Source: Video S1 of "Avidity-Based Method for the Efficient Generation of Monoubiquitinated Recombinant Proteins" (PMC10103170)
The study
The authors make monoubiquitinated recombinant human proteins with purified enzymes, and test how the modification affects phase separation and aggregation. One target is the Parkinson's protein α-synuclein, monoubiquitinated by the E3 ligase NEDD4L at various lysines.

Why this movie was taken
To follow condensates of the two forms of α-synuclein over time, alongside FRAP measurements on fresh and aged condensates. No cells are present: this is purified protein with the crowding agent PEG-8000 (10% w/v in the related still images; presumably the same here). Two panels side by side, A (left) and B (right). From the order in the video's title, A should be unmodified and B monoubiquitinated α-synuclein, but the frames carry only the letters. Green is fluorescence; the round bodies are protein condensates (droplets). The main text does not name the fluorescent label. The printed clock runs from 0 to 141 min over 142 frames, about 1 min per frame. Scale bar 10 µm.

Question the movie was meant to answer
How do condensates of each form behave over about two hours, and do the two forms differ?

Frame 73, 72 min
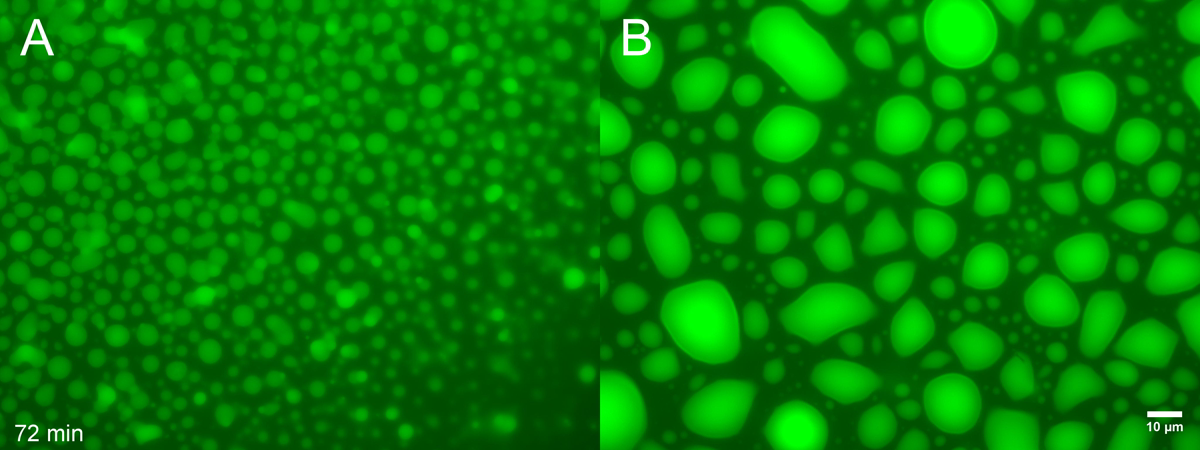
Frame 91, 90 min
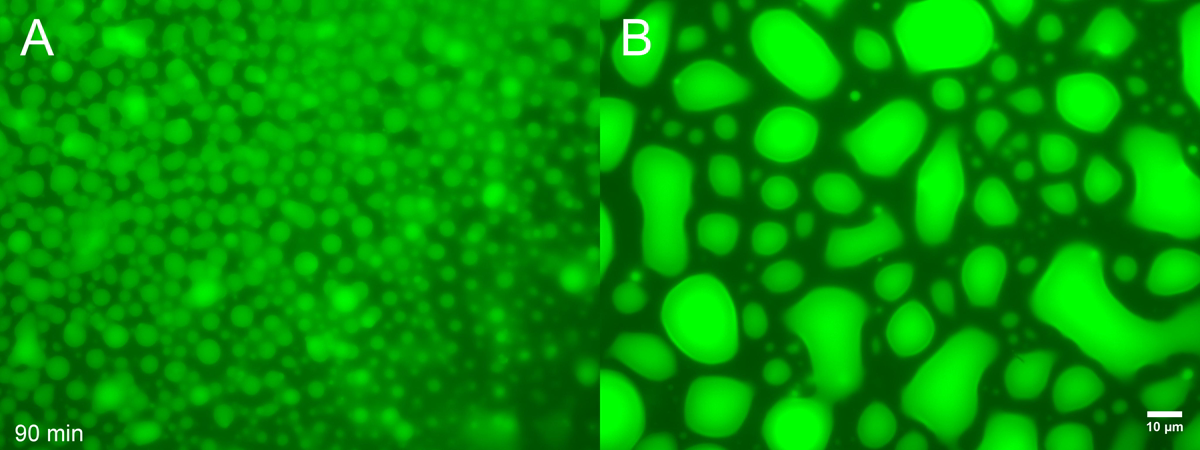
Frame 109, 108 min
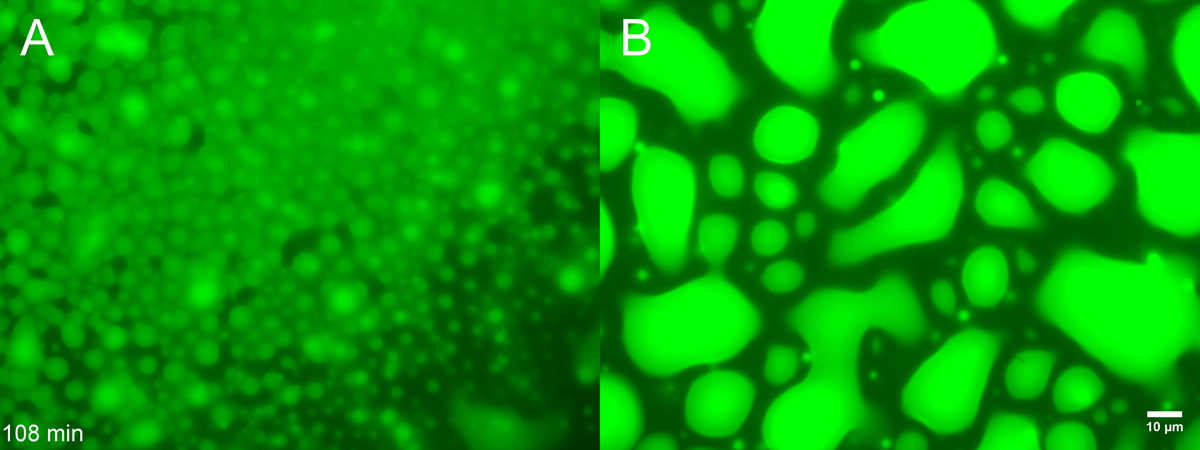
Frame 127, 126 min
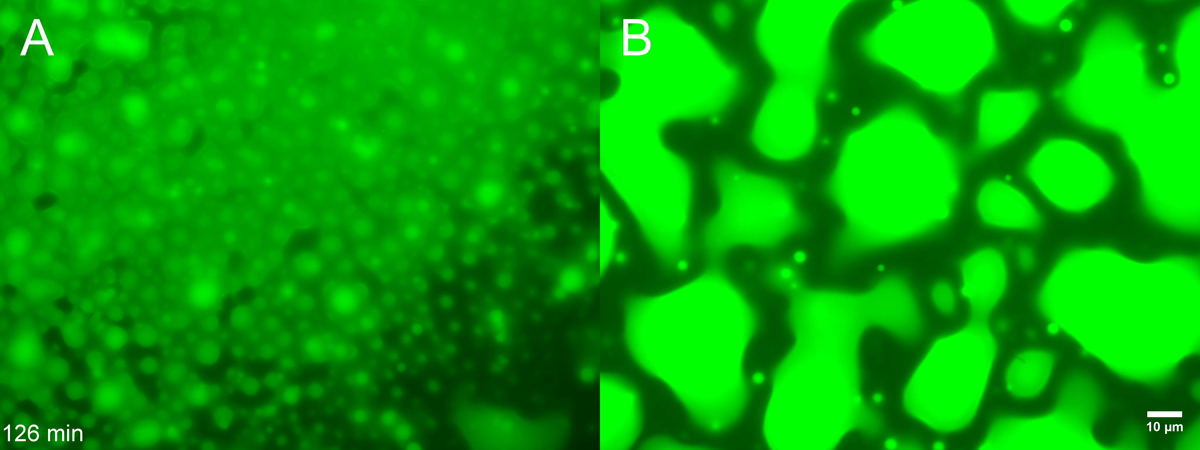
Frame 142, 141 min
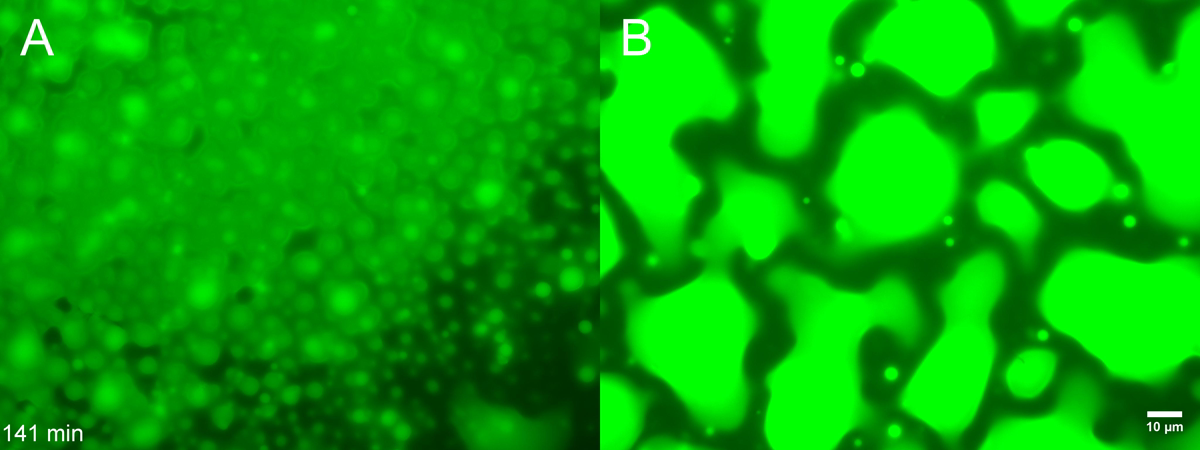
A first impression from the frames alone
The presumed unmodified condensate seems to invert: droplets in dilute phase become dilute pockets in a near-continuous dense layer, yet the old droplets stay visible. Seen: from about 80 min the gaps brighten, starting at upper right and sweeping left. By 108-141 min only small sharp-edged dark pockets remain, and settled droplets persist in place as faint discs. Some pockets last 30 min or more without obviously closing or rounding. Established: one simple liquid wetting droplets of the same liquid should merge with them and erase their outlines. Inference: either the film and older droplets differ in density or material state (aged, skinned or gelled droplets under newer liquid), or the film lies above the droplets, separated by a thin dilute layer. Pockets that neither close nor round would mean arrested interfaces.

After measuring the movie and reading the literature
Settling protein layer buries older Parkinson's-protein droplets
In the upper part of one movie panel, protein-rich signal fills the gaps between settled α-synuclein droplets after about 85 minutes, leaving dark pockets that mostly close, while the older droplets stay in place as fading outlines.

Depth and material state could not be tested: there is no z-stack, second colour or FRAP of individual structures, and no other movie. What follows is one field.

The observation is real in the upper half of panel A, presumed unmodified α-synuclein. Between frames 86 and 142 the contrast between a droplet and its neighbouring gap fell to under half in 40 of 44 droplets upper right and 40 of 42 upper left, but in 25 of 40 lower left and 2 of 20 lower right. Until about frame 86 droplets and gaps in the upper right brightened together, as if dense material lay out of focus above them. Then gaps rose while droplets did not in 41 of 44 upper-right cases; this stricter sign was less common elsewhere (16 of 42, 1 of 40, 0 of 20). Simulated blur strong enough to give the same contrast would widen edges to about 7 px, against 4.7 px measured. Saturation and drift are excluded.

Older droplets stay in place: 41 of 44 upper right still stood out at frame 121 and 31 of 44 at frame 142, and the old pattern correlates far above a shifted null. They fade. Dark pockets also close: of 46 at frame 105, 16 remained 37 minutes later and 6 kept half their area. Arrest is thus not shown.

My reading, about 60%, is that suspended dense phase settles, spreads and fills the gaps in a layer of droplets that merge slowly. Nearly constant panel brightness after frame 91 fits redistribution, although brightness was still rising when filling began. One prediction failed: few pockets darkened as overlying light should have cleared (6 of 46). A film just above the droplets remains possible at about 25%.

The paper reports coalescence only for the monoubiquitinated form and infers gelation of the unmodified one from FRAP; it does not describe this event in the text, Fig 2 or Figs S8-S9. The nearest opened work shows suspended α-synuclein condensates fusing with surface-wetted ones at 1.5 h, and α-synuclein/Tau rafts are known. What remains new is narrow: same-protein droplets visible as fading outlines within the filling layer. Two coexisting material states are not excluded, at about 15%. A z-stack at 60-140 min and a second-colour batch added at 70 min would decide.

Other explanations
Film above the droplets with a thin dilute layer between (about 25%). For: no z-stack, widefield imaging, pockets mostly do not darken. Against: pocket edges (4.5-5.6 px) about as sharp as lower-right droplet edges (4.6-5.2 px) at f101-f131; a uniform overlying film would preserve droplet-gap contrast, which halved in 80 of 86 upper-field droplets, so such a film would have to be thin or absent over droplets. 
Dense pile of small settled droplets, not a true film (about 10%). For: granular look until about f96. Against: smooth filled areas with continuous contours at f133-142. 
Defocus or display scaling alone (under 5%). For: edges blur from 3.9 to 4.8 px and focus shifts late. Against: blur simulation and the lower-right control, no saturation. 
Reversed labels: the paper says the monoubiquitinated form frequently coalesced and enlarged, which matches B.

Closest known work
Nearest: PMC12661020 (passages opened). Same: α-synuclein condensates (with polylysine and 10% PEG-8000) settle, wet the well bottom, and suspended ones fuse with wetted ones at 1.5 h. Differs: polycation, 37 °C; no buried outlines or trapped pockets in the passages read. 
PMC9357037 (passages opened). Same: α-synuclein/Tau droplets wet into continuous 'protein rafts'; α-synuclein/polylysine gels and stops wetting. Differs: two-protein coacervates, and the two behaviours occur in different mixtures. 
PMC9156751 (passages opened). Same: liquid and arrested droplets in one sample. Differs: Dhh1, no film. 
PMC8924231 (passages opened): simulation of ageing competing with fusion. 
PMC10216457 (passages opened): α-synuclein with PEG alone fuses, then loses FRAP by 48 h; no film. 
PMC11425899 and PMC12667540: keyword search only, nothing matching. 
Left as new: older droplets of the same protein seen as fading outlines in the filling layer, with transient dark pockets, in one field of one recording. The search covers open papers by title and abstract only.

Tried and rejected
Uniform haze: rejected upper right (41 of 44 gaps rise while droplet does not, against 0 of 20 lower right). Blur alone: rejected by simulation. Saturation, drift: rejected. Pockets darken as glow clears: my own supporting point, failed (6 of 46; 9 of 22 survivors) and withdrawn. Long-lived pockets as evidence of arrest: rejected for most (6 of 46 keep half their area). Clean right-to-left front: weak, R² 0.35. Late correlation loss as proof of merging: not used, since the control also falls (0.66 against 0.58). Rings at f136-142 as skins: not used; they appear with a late focus change and the median profile shows no rim. Isolated-peak test replaced, because random sites score 35-47%. A check failed on syntax, rerun as a check.

